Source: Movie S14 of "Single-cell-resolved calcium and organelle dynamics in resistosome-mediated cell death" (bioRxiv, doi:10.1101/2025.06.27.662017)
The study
The authors use a copper-inducible system in Nicotiana benthamiana leaves to switch on a pathogen effector (AVRblb2). The sensor Rpi-blb2 recognises it and activates the helper immune receptor NRC4, which triggers hypersensitive cell death. They film living leaf cells to follow calcium and organelles during this process.

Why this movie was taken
It is the endoplasmic reticulum (ER) part of the organelle series. Leaves transiently express Rpi-blb2, copper-inducible AVRblb2, the copper-responsive activator CUP2-p65, mCherry-HDEL and NRC4-GFP; copper was applied two days after infiltration, then confocal imaging began. Left panel: mCherry-HDEL (magenta), ER. Middle: NRC4-GFP (yellow), the receptor, with plastids (cyan, probably chlorophyll autofluorescence). Right: merge. The printed clock (read as h:min:s) runs from -00:12:01 to 00:16:49, with zero set by a reference event in the NRC4-GFP channel; frames are about 6.4 s apart (calculated from the clock and frame count). Scale bar 20 µm. Several neighbouring cells are in view and need not be synchronous.

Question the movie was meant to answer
Does the ER change in movement or form after NRC4 is activated, and when relative to changes in NRC4-GFP?

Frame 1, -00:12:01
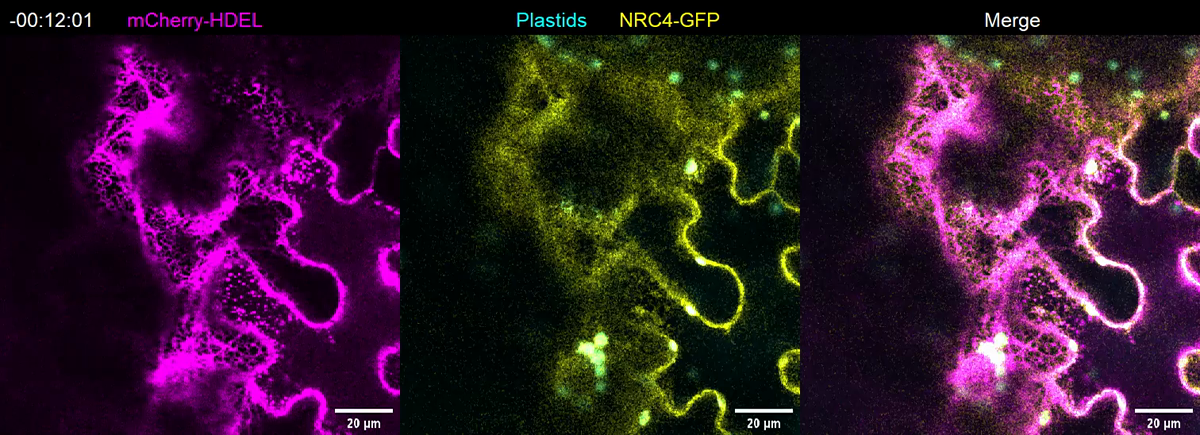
The system is leaf epidermis: lobed pavement cells whose large vacuoles press a thin layer of cytoplasm against the wall. mCherry-HDEL is retained in the ER lumen, so it outlines the tubules and sheets that fold proteins, store calcium and, in healthy plant cells, are constantly remodelled by actin-myosin transport. NRC4-GFP reports the helper receptor. From other work, once Rpi-blb2 senses AVRblb2, NRC4 assembles into a resistosome at the plasma membrane, where it is thought to drive calcium influx and death. The movie asks whether the ER stops or breaks up around that switch.

Twelve minutes before the reference event, the central cell still looks intact: its ER is a connected mesh in the surface cytoplasm, and NRC4-GFP is mostly diffuse there and continuous along the lobe edges, around vacuoles that exclude both markers. The brightest compact bodies are probably plastids, some clustered near a likely nucleus, rather than NRC4 assemblies. Between two of its lobes, however, the ER marker sits in separate round dots, and a weak mCherry haze fills the adjoining space. This is probably a neighbouring cell further along toward death, with fragmented ER and leaked marker, although uneven expression could contribute. One frame cannot show ER movement.

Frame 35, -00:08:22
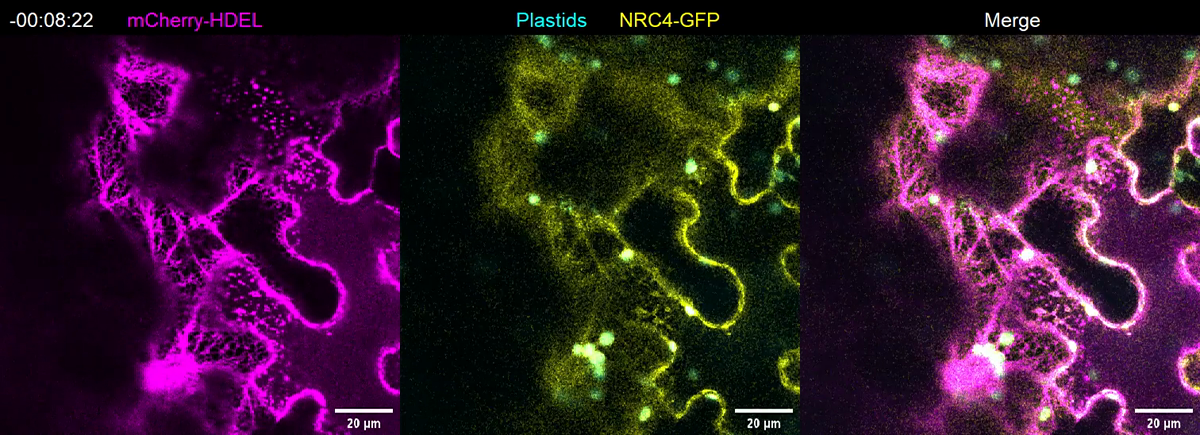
The central cell's ER is still being actively remodelled, so its transport machinery is working more than eight minutes before zero. Between -12:01 and -08:22 the thick ER-rich cytoplasm along its vacuole thins and shifts, leaving fine polygonal mesh crossed by straighter strands. Several strands reposition within about half a minute, and plastids appear beside them by the end. This is what actin-myosin streaming would produce. NRC4-GFP remains mostly diffuse and follows the same strands, with no clear new puncta along the cell edge.

A patch of surface ER across the vacuole behaves differently: at the start it has short linked tubules, but by about -10:11 these have become separate round dots, and they stay that way. The ER there has probably vesiculated, as calcium overload or loss of tubule-shaping forces could cause, though a focus shift could contribute. Whether it belongs to the central cell or a neighbour is unclear. The dots between the lobes also persist, so ER breakdown appears local or cell-by-cell rather than simultaneous.

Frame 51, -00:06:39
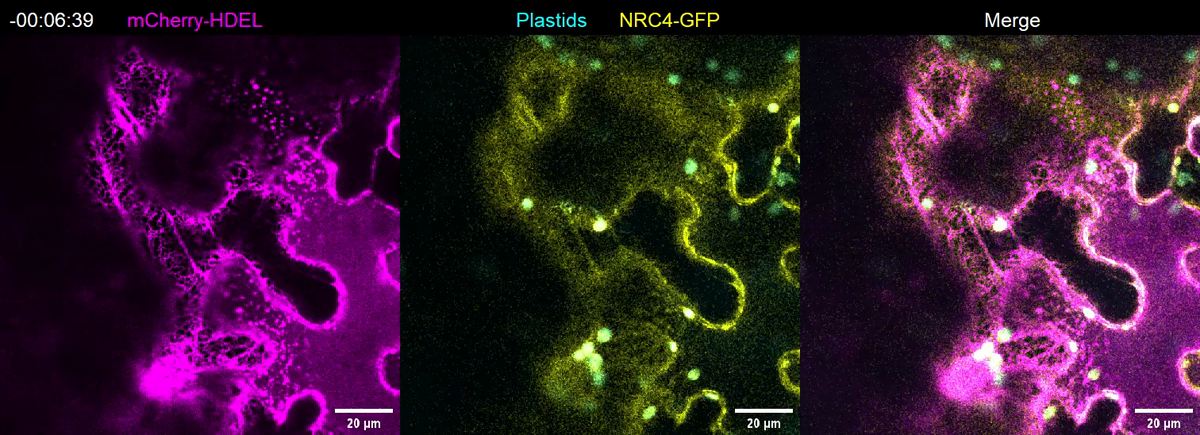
The central cell is still transporting its ER and plastids less than seven minutes before zero, so NRC4 has not visibly stopped its motility. Strands shift and straighten within tens of seconds, and fine mesh persists. A plastid beside the vacuolar lobe travels about 13 µm toward the lobe's neck between -08:22 and about -07:05, then stays there. Behind it, the cytoplasm at the neck thins and opens, probably through normal streaming and strand remodelling. NRC4-GFP remains diffuse and along the lobe edges, without clear new puncta.

The neighbouring space changes more steadily: its mCherry haze brightens by roughly 70% in this interval, and the dots between the lobes become fewer or harder to separate from their surroundings. More ER-lumen marker is probably escaping into the neighbour's vacuole or mixed cell contents, supporting the earlier suggestion of a more advanced cell, though a focus shift could add to both changes. NRC4-GFP rises there too, but stays very faint. Low expression, degradation or acid quenching of GFP, which mCherry withstands better, could explain the mismatch.

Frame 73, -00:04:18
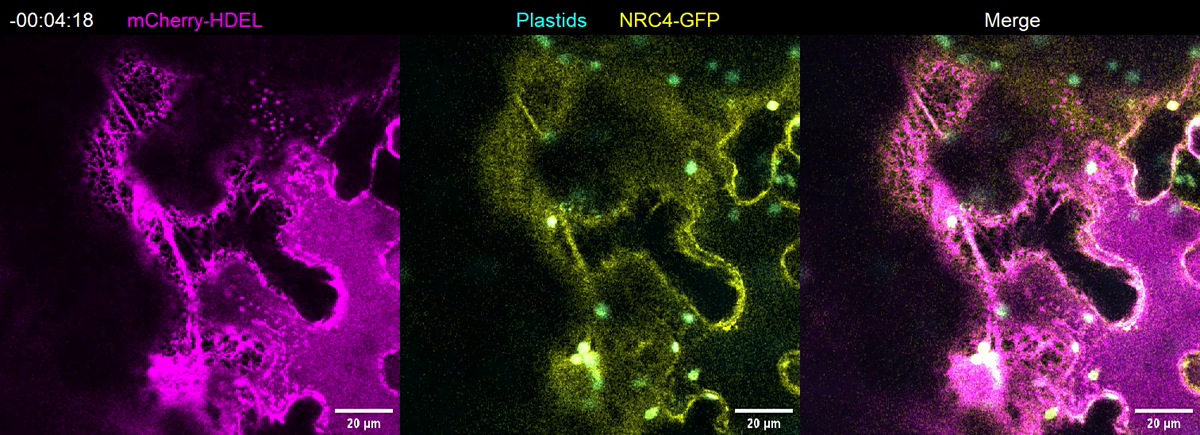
The central cell is gathering ER into a thick transport strand while its ER network stays connected, so less than five minutes before zero its motility machinery still works. The strand thickens first near the likely nucleus by -05:28, then its ER-rich front runs past the vacuolar lobe's neck, covering roughly 25 µm in under half a minute; by -05:03 to -04:18 the mass has built up at the far end. The front therefore seems to advance away from the nucleus at about 1 µm/s, within the range reported for myosin-driven organelle traffic in N. benthamiana (0.6–3 µm/s, PMC4591342). NRC4-GFP lies along the same strand, as expected if it follows the cytoplasm.

Plastids move too: the one at the neck leaves its place by -05:28, and another moves from the cortex toward the strand after -05:03. Polygonal mesh persists beside it, so this looks like reorganisation rather than fragmentation, although early stress-induced bundling is possible. NRC4-GFP shows no clear new puncta along the lobe edges.

The ER dots across the vacuole persist but dim slightly. The neighbour's mCherry haze rises by a further 40% or so, so its leak is still progressing.

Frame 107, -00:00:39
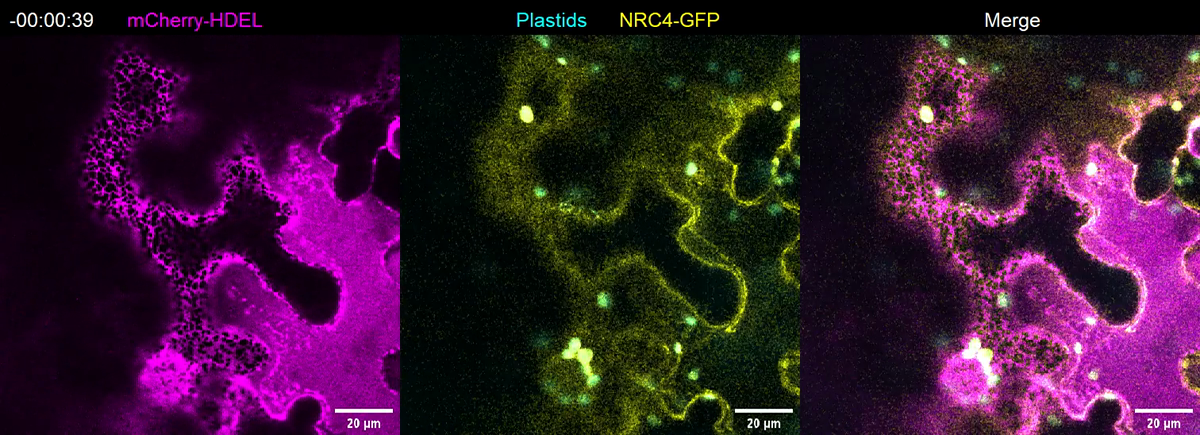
The central cell is now losing its long-range ER transport, and this begins before zero. Its thick strand still spans the cytoplasm at -03:07, thins by -02:28, splits into fainter threads by -01:50, and the last of these fade by about -01:00. Over the same one to two minutes the ER pattern goes from changing every half minute to almost frozen in all lobes. What remains is a connected, nearly motionless polygonal mesh with thickened junctions and rounded gaps, so motility is lost while the network itself is still whole. The dense ER around the likely nucleus loosens. A plastid that arrives in the upper lobe at about -03:39 barely moves after -03:07, and the neck plastids hold position from -01:50.

Actin-myosin pulling has probably failed, letting bundled ER relax. Actin is not labelled here, but in this study's LifeAct movie thick actin bundles present at -06:01 are mostly gone by 00:25. NRC4-GFP loses its strand too, arguging against an ER-only effect, yet it shows no clear new puncta. Specks along the border of the rounded lobe have been there since the first frames, so they are not new assemblies.

The dots across the vacuole fade by -02:28 together with NRC4-GFP in the same patch, so that cortex probably moved out of the optical section rather than losing its ER marker. The neighbour's haze levels off.

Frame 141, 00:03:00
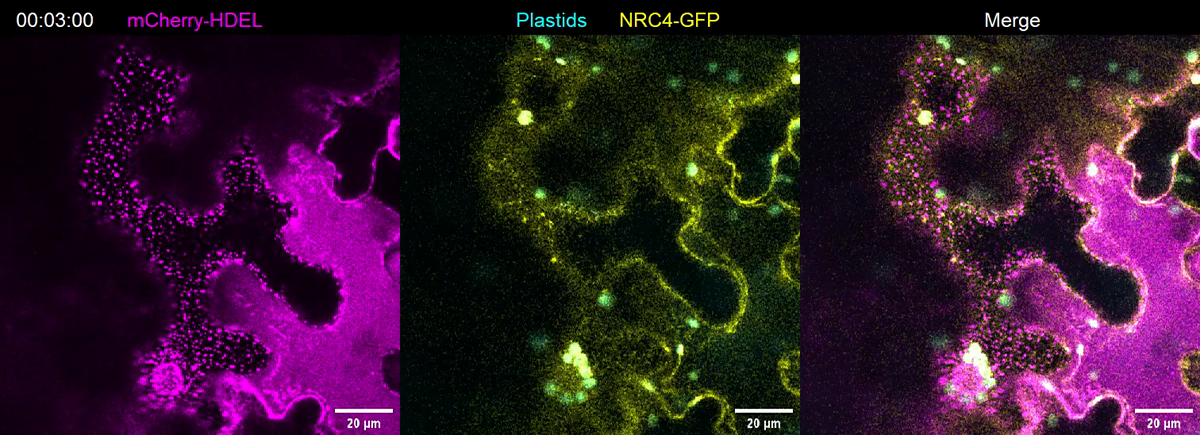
The central cell's ER now breaks up in place, minutes after its long-range transport failed. At zero, its motionless mesh still encloses polygons. Polygons start to open at about 00:30, are gone from the middle of the cell by about 01:15 and from the upper lobe by about 02:00, and by 03:00 nearly all the surface ER is separate round dots. The lobes differ by less than a minute, suggesting a cell-wide signal. Calcium overload or loss of tubule-shaping forces could make tubules pinch off and round up, though neither is measured here. ER around the likely nucleus shrinks to a ring with dots beside it, probably the nuclear envelope.

NRC4-GFP gathers into puncta as this begins: the first appear near the narrow cytoplasmic neck at about zero, with several by 00:32, and they barely move afterward. In the middle of the cell they appear only at about 01:00, as the mesh there is already opening, so puncta do not clearly come first everywhere. More than half the puncta and specks overlie ER dots, about twice the chance rate, although some of the brightest do not. They may be NRC4 assemblies at the plasma membrane, some near ER contact sites, but membrane location is not resolved and slight channel bleed-through could add to the overlap.

Plastids stay nearly still. The order is motility loss, then NRC4 puncta and ER fragmentation within about a minute of each other.

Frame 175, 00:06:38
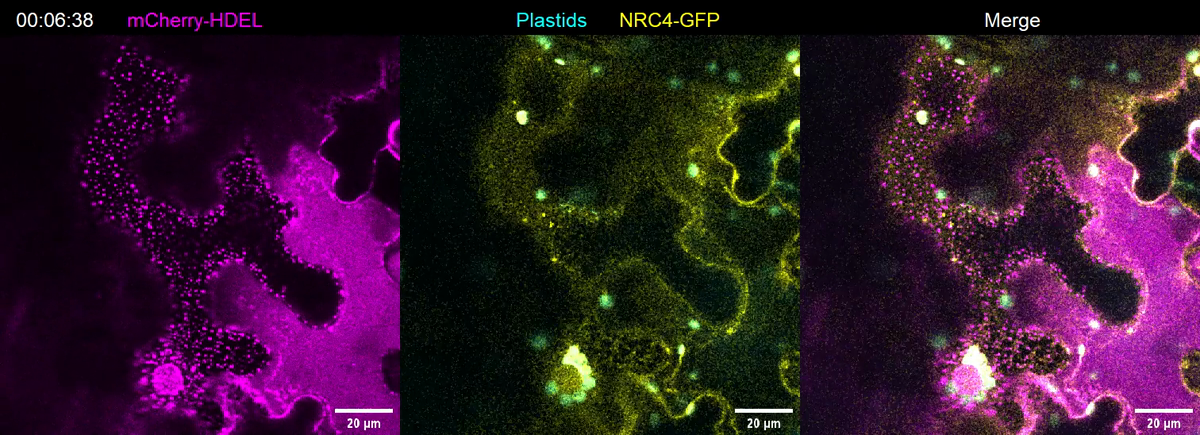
The central cell's ER stays fragmented, with no sign of reconnecting, so its collapse lasts for minutes rather than being a brief pulse. From 03:00 to 06:38 the remaining short pieces round up into better-separated dots that hardly move. This is what membrane tension would do to tubules that have lost their shaping and pulling forces, and it fits motility that has not restarted.

The cell's compartments also begin to mix. In its narrow, vacuole-filled lobe the faint NRC4-GFP signal is flat until about 05:00, then roughly doubles by 06:38, evenly through the space, and mCherry-HDEL edges up with it; the neighbouring cell's rounded lobe shows no such rise. NRC4-GFP along the edge of this lobe starts to fall at the end of the interval. Cytosol is probably leaking across the tonoplast, although the rise is small and no tear is seen.

At the likely nucleus, the mottled ring of mCherry-HDEL becomes a nearly solid disc by 06:38, surrounded by larger ER dots, and NRC4-GFP inside it also climbs. Both markers may be entering the nucleoplasm through a failing envelope, but the nearby plastids brighten until about 05:00, so the nucleus also moved further into focus.

The NRC4-GFP puncta at the narrow neck persist in place, so these are stable assemblies. The neighbour's haze persists.

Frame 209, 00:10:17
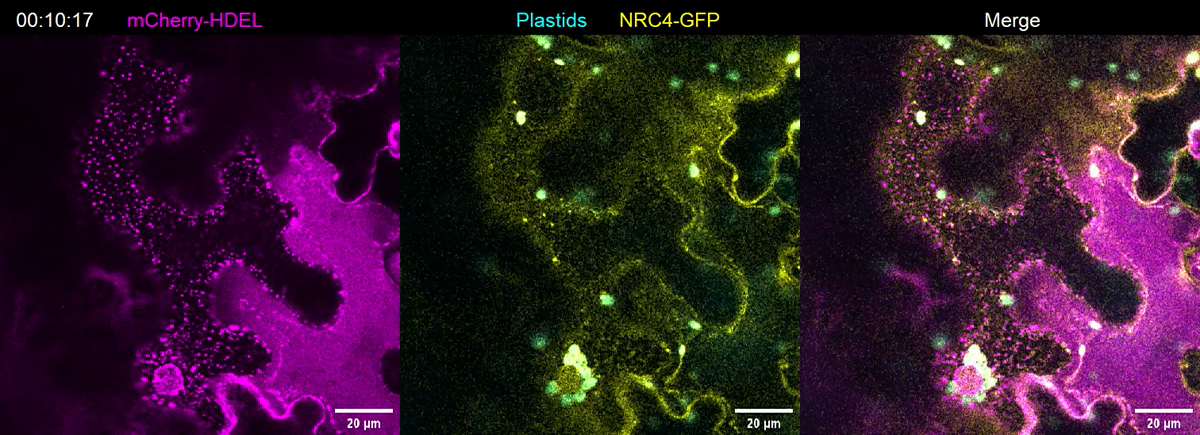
The central cell's ER stays in pieces and its transport stays off: more than ten minutes after zero, its round mCherry-HDEL dots show no reconnection and the plastids barely move.

The likely nucleus changes abruptly. Its disc stays bright in both markers, with NRC4-GFP still climbing, until about 08:53; within some 25 seconds mCherry-HDEL inside then drops by about a quarter and NRC4-GFP by nearly a third, leaving a ring with a mottled interior. The plastids packed around it keep their brightness and position, so a focus step is unlikely. The simplest reading is that both proteins had entered the nucleoplasm and then escaped as the envelope gave way, although no tear is seen and an overlying pool of cytoplasm draining away could look similar.

Other compartments look leaky as well. NRC4-GFP along the edge of the narrow lobe falls by about a quarter by 07:00, while the raised signal in the vacuole holds at about twice its earlier level. The faint mCherry haze between the ER dots creeps up from about 09:00 and nearby ER dots begin to dim, but neighbouring areas rise slightly too, so slow focus drift may contribute. A faint curved strand emerging beside the cell fits such a drift.

NRC4-GFP puncta persist at the neck, as stable assemblies would, and the neighbour's haze remains, fading slowly.

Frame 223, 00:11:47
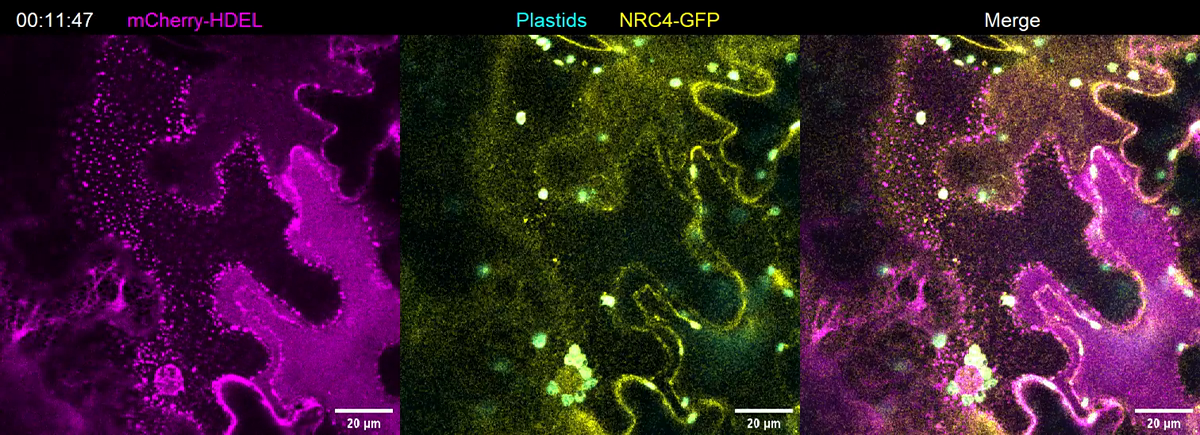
The central cell's ER remains fragmented nearly twelve minutes after zero, and its interior is slowly filling with mCherry-HDEL haze, now about half again as strong as at 08:00. The rise is already under way before the cell borders shift, which supports continued leakage of lumen marker. Round ER dots now mostly line the lobe margins, and the likely nucleus keeps its ring. Cell borders sharpen and shift together, mainly after 11:00, so the optical section probably moved deeper, or the tissue sagged as dying cells lost turgor. Fading cortical NRC4-GFP specks therefore need not mean that assemblies dissolved.

A cell beside or below the central one shows branched, still connected ER, brightening from 11:15. This fits cell-by-cell collapse, although the focus change prevents a reading of its motility.

In the cell above, whose rounded lobe interlocks with the central cell, NRC4-GFP surges and peaks at about 11:40 as its surface cytoplasm passes through the section, while an even mCherry haze appears behind it. That haze could be leaked marker inside a cell whose ER had already fragmented, or out-of-focus cytoplasm.

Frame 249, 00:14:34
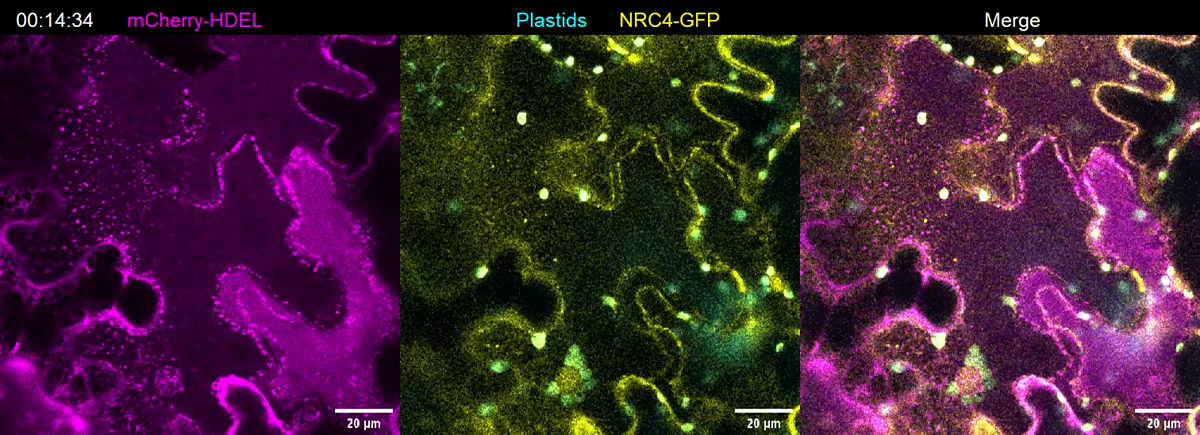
The central cell's compartments are failing further: the faint, even mCherry-HDEL haze through its interior grows by roughly another 40% between 11:47 and 14:34, while its ER dots grow fewer and dimmer and the ring around the likely nucleus almost disappears. Lumen marker is probably escaping from ER fragments and spreading across a leaky tonoplast. The deepening optical section must contribute to the lost dots and ring and to part of the haze, but an adjacent cell's interior stays about four times darker and almost black for both markers, arguing against a general rise in background; rupture itself is not resolved. The cell above also holds an even mCherry haze, as strong as the central cell's, so it has probably leaked too.

The adjacent cell, beside the likely nucleus, keeps continuous ER along its margins and a strand crossing its dark vacuole, so its tonoplast is probably intact. Its rounded lobes come into view by 12:45 and then hold steady. Refocusing could reveal them, or a turgid cell may be bulging against a softening neighbour. Collapse therefore remains cell by cell, and the central cell's ER shows no reconnection.

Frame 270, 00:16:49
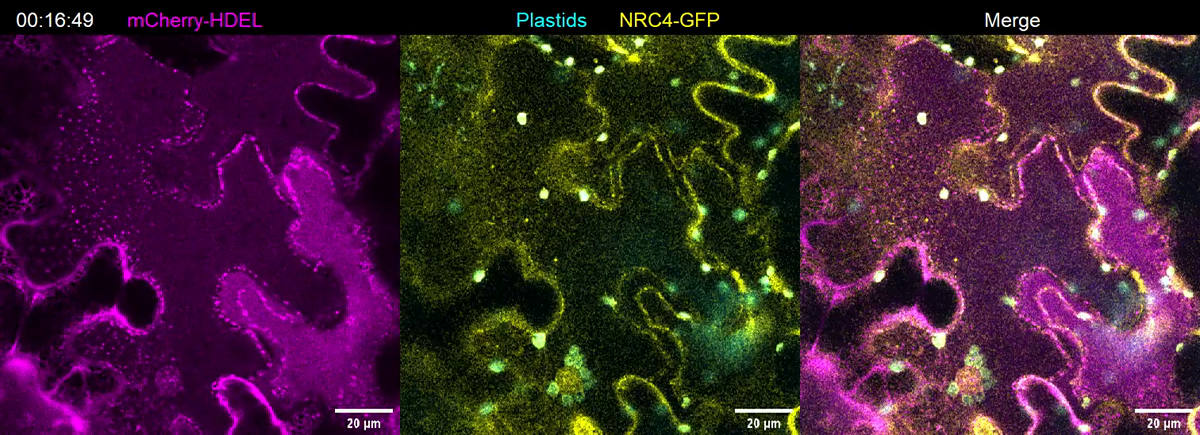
The central cell shows no recovery by the end of the movie. Its mCherry-HDEL haze persists, slightly stronger, and the surviving ER dots stay separate and become sparser, while its plastids hold position. This fits continued loss of ER contents into a leaky cell interior, although deeper focus can also remove dots and no sudden tonoplast rupture is seen.

The adjacent cell still keeps both markers out of its vacuole and its marginal ER is continuous. Between 14:34 and about 15:38, the cytoplasmic fold between two of its dark lobes withdraws and they join, while a thin ER-bearing partition still separates the rounded end lobe. This is probably vacuole and strand remodelling in a living cell, though a focus shift could mimic it.

For the central cell, the movie therefore supports this order: ER transport fails in the two minutes before zero, NRC4-GFP puncta appear from about zero, and the mesh opens between about 00:30 and 02:00 and is dots by 03:00. NRC4-GFP then begins to enter the vacuole at about 05:00 to 06:30, the nucleus suddenly loses marker at about 09:00, and mCherry haze builds afterward. The last steps are faint signals and less certain than the first three. Timing alone does not prove that NRC4 puncta cause the fragmentation.

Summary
In these leaf cells, Rpi-blb2 senses AVRblb2 and activates NRC4, which from other work forms calcium-permeable assemblies at the plasma membrane. In the central cell, mCherry-HDEL shows a connected, moving ER until a thick transport strand, still present at -03:07, thins by -02:28 and is gone by about -01:00. The ER is then almost frozen but still a closed polygonal mesh. NRC4-GFP puncta appear from about zero near the cytoplasmic neck and at about 01:00 in the middle of the cell. The mesh opens from about 00:30, has no closed polygons by 02:00, and is separate dots by 03:00 that never reconnect. Later the compartments probably leak: faint NRC4-GFP doubles in the vacuole between about 05:00 and 06:30, the nucleus suddenly loses both markers at about 09:00, and mCherry haze then builds inside the cell. Cells collapse asynchronously: one neighbour fills with mCherry haze well before zero, while another keeps continuous ER and a dark vacuole to the end at 16:49.

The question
Partly answered: the changes and their order are clear in one cell, but cause is not. ER movement stops first, between about -02:30 and -01:00, before any clear NRC4-GFP puncta. ER form changes afterward, from about 00:30 to 03:00, overlapping with puncta formation; in the middle of the cell, mesh opening starts no later than the local puncta. Activation could precede visible puncta, so motility loss need not precede NRC4 activation. In this study's RCaMP movie, one cell's calcium signal brightens before puncta are seen. This movie has no calcium signal or inactive-NRC4 control. Focus shift mainly affects readings after about 11:00, not this sequence.

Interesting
1. ER strand and plastids stop together before the ER fragments, suggesting shared actin-myosin failure. The order is fairly certain, the mechanism a guess, though actin bundles also vanish around zero in this study's LifeAct movie. Image actin, ER and a calcium sensor together, and test whether actin or myosin inhibitors alone fragment ER.

2. One neighbour's mCherry haze rises about fourfold, mostly between -08:00 and -03:00, while NRC4-GFP there rises only faintly. ER contents may have entered an acidic or proteolytic vacuolar space, where mCherry outlasts GFP; low NRC4 expression is an alternative. Confidence is moderate for leakage, low for the route. Use a tonoplast marker, a pH sensor and an acid-stable NRC4 tag.

3. Vacuole and nucleus seem to fail at different times: NRC4-GFP enters the vacuole from about 05:00, and the nucleus loses about a quarter of its mCherry and a third of its NRC4-GFP within 25 seconds near 09:00, while the plastids around it do not change. The drop is clear, envelope rupture is inferred from one nucleus, and the vacuole signal is faint. Film tonoplast and nuclear-envelope markers with a free nuclear protein in three dimensions, comparing inactive NRC4.

